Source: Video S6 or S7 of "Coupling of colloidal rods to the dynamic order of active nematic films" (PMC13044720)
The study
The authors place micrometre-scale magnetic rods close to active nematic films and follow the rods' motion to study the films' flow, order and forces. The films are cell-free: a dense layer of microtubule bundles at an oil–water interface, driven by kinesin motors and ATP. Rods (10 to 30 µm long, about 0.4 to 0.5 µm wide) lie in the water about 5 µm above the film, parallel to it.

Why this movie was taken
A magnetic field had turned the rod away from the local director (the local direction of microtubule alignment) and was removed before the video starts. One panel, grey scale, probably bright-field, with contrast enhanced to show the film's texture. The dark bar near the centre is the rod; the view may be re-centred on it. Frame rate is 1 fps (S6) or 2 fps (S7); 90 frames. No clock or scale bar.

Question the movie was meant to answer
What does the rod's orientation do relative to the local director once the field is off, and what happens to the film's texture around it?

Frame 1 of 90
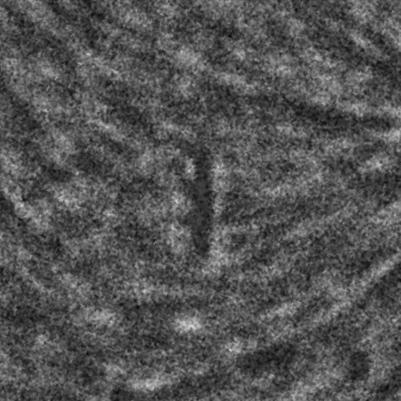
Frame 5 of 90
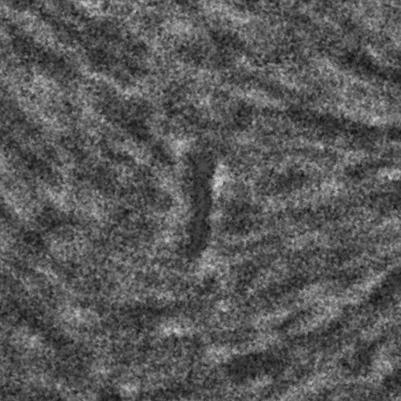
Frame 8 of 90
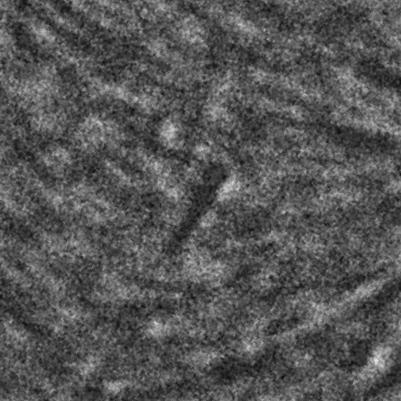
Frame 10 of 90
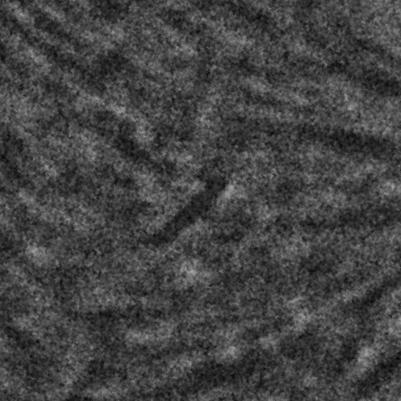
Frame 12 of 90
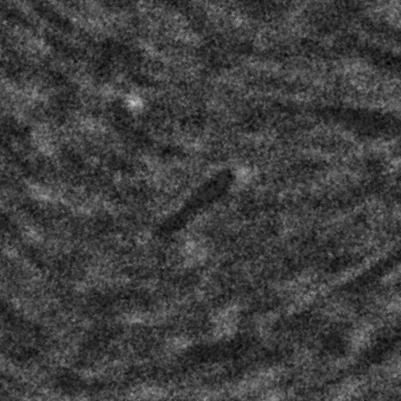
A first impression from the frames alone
The rod's first turn is S-shaped: slow near perpendicular, fast at intermediate angles, then slow. Seen: the rod hardly turns over frames 1-5 (about 5-8°). It then turns about 25° over frames 5-8 and 15° over 8-10, slows at 10-12, and finishes with a smaller step by about 18. The film around it turns far less and, during 12-18, slightly the opposite way. Established: a torque toward a two-fold (nematic) axis vanishes at exactly 90°, peaks near 45° and vanishes at 0°. Inference: the early delay and later speed-up look like escape from the unstable perpendicular orientation, which carriage by the film or free Brownian rotation would not predict. The pause at 10-12 does not fit a smooth law. A leftover field along one fixed direction would also turn the rod, but its curve would follow the field axis and not the director. The film is extensile and flowing, so the torque could be hydrodynamic (fine flow along bundles) and not elastic.

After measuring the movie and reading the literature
Released rod's uneven turn is already plotted
After the magnetic field is switched off, this one rod barely turns for about two seconds, then swings quickly by about 65 degrees and slows; this is the paper's own worked example, and three other releases show that the angle to the film alone does not set the speed.

A magnetic rod lying above a film of sliding microtubule bundles was turned across the bundles and let go. The first reader saw it wait, swing fast, then slow. In this one release two trackers confirm the main shape: no measurable turn in frames 1-5 (0.0 +/- 1.2 deg/s by template), about -10 deg/s in frames 6-12, and rest near 20 deg from frame 16. Some details fail. The pause at frames 10-12 is within tracking error, and the step after it is about as fast as the first.

The curve is already published. The frames are those of Fig. 5 at 0, 3, 5.5 and 20 s, so this is the recording captioned Video S5, at 2 frames per second. Fig. 6a plots the angle and Fig. 7b the rate. The paper gives an extension torque that vanishes at 0 and 90 deg and peaks at 45, plus a shear torque largest at 90.

Does angle set the speed? The test came out for the idea in 1 of 4 releases. Here the sin(2 angle) law beats an exponential relative to the director, but a plain logistic does as well, and in lab angle the law has no advantage. My director is rough early and disagrees with Fig. 6a later. The three sister rods speak against the law. The s008 rod crosses the perpendicular at its fastest and then stalls near 74 deg. The s010 rod drops from 67 to 40 deg and stalls there, where extension torque should be near its peak. The s009 rod is fastest at its largest angles. None shows a clear slow start; s009 has a faint one, and held first frames in s009 and s010 could hide a lag.

The size of the torque is not explained. The fit needs 0.24-0.32 rad/s, and Fig. 7a shows about 0.015. My fit of film motion predicts about -3 deg/s in frames 4-10, where the rod turns at -11, and +2 to +3 in frames 11-14, where it turns at -10; in frames 1-3 it predicts -3 to -4, when the rod barely moves. Fig. 8 shows a like shortfall. But the same measure predicts later turning weakly or not at all, so I cannot tell fine flow from an extra torque. A late field switch-off could make the wait; the SI says otherwise, and the file cannot test it.

Seen: an S-shaped turn in one rod. Untested: its cause. It is in the source paper, and I score it low.

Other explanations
1. Field still on, or off late, in frames 1-4 (about 18%). For: abrupt start, about 14 deg between frames 5 and 6 by template; film flow should already be turning the rod; no clear lag in 3 of 3 sisters. Against: SI says millisecond switching, and captions say the field was removed before the video. Cannot be tested from the file. 2. Extra direct torque, elastic or recoil of film or gel (about 12%). For: burst 3-4 times the flow-predicted rate, and against film rotation in frames 11-14. Against: the paper sees no director distortion; my flow fit also predicts later turning badly (r = 0.41 in frames 15-50, -0.07 in 50-86), so the mismatch is not specific to the release; recoil should be fastest at once, whereas here the rod waits. 3. Carriage by film rotation alone: at most about -2 deg/s, then of opposite sign; not supported at the scale measured. 4. Brownian turning: the paper puts rotational Peclet near 30; unlikely. 5. Leftover fixed-axis field drives the turn (about 3%): in lab angle the two-fold law is no better than an exponential, and displays may be rotated, so not cleanly excluded. 6. Tracking artefact: two trackers agree on the S shape; retained for the 10-12 pause. Remainder unassigned.

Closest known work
PMC13044720 (opened, figures and SI): nearest; same recording, same curve, same sin(2 angle) term plus shear. What is left as new is only the size mismatch and the sister-movie stalls, neither explained here. PMC6331558 (opened, passages): magnetic peanut colloids in an ordinary nematic, magnetic against elastic torque; passive, embedded. PMC8199132 (opened, passages): simulated magnetic capsule in a passive nematic with a cos-squared orientation energy; same two-fold symmetry, elastic. PMC6934612 and PMC7596724 (abstract openings only): carbon fibres in nematics turned by electric field against the director. Turning of slender rods in flow is established (Jeffery; named in the source).

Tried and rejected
Inertia tracking alone (fails at frame 5). Affine film-flow fit: recovers imposed strains of 0.015, 0.05 and 0.12 rad/s within 5% on warped frames, but on real frames predicts later turning poorly, so it does not prove an extra torque. First binning of s009 and s010 used a wrong column, redone in a check. A larger flow run returned nothing and was repeated smaller. The frames 10-12 pause: not secure. Angle law as a general rule: contradicted by 3 of 3 sister movies.

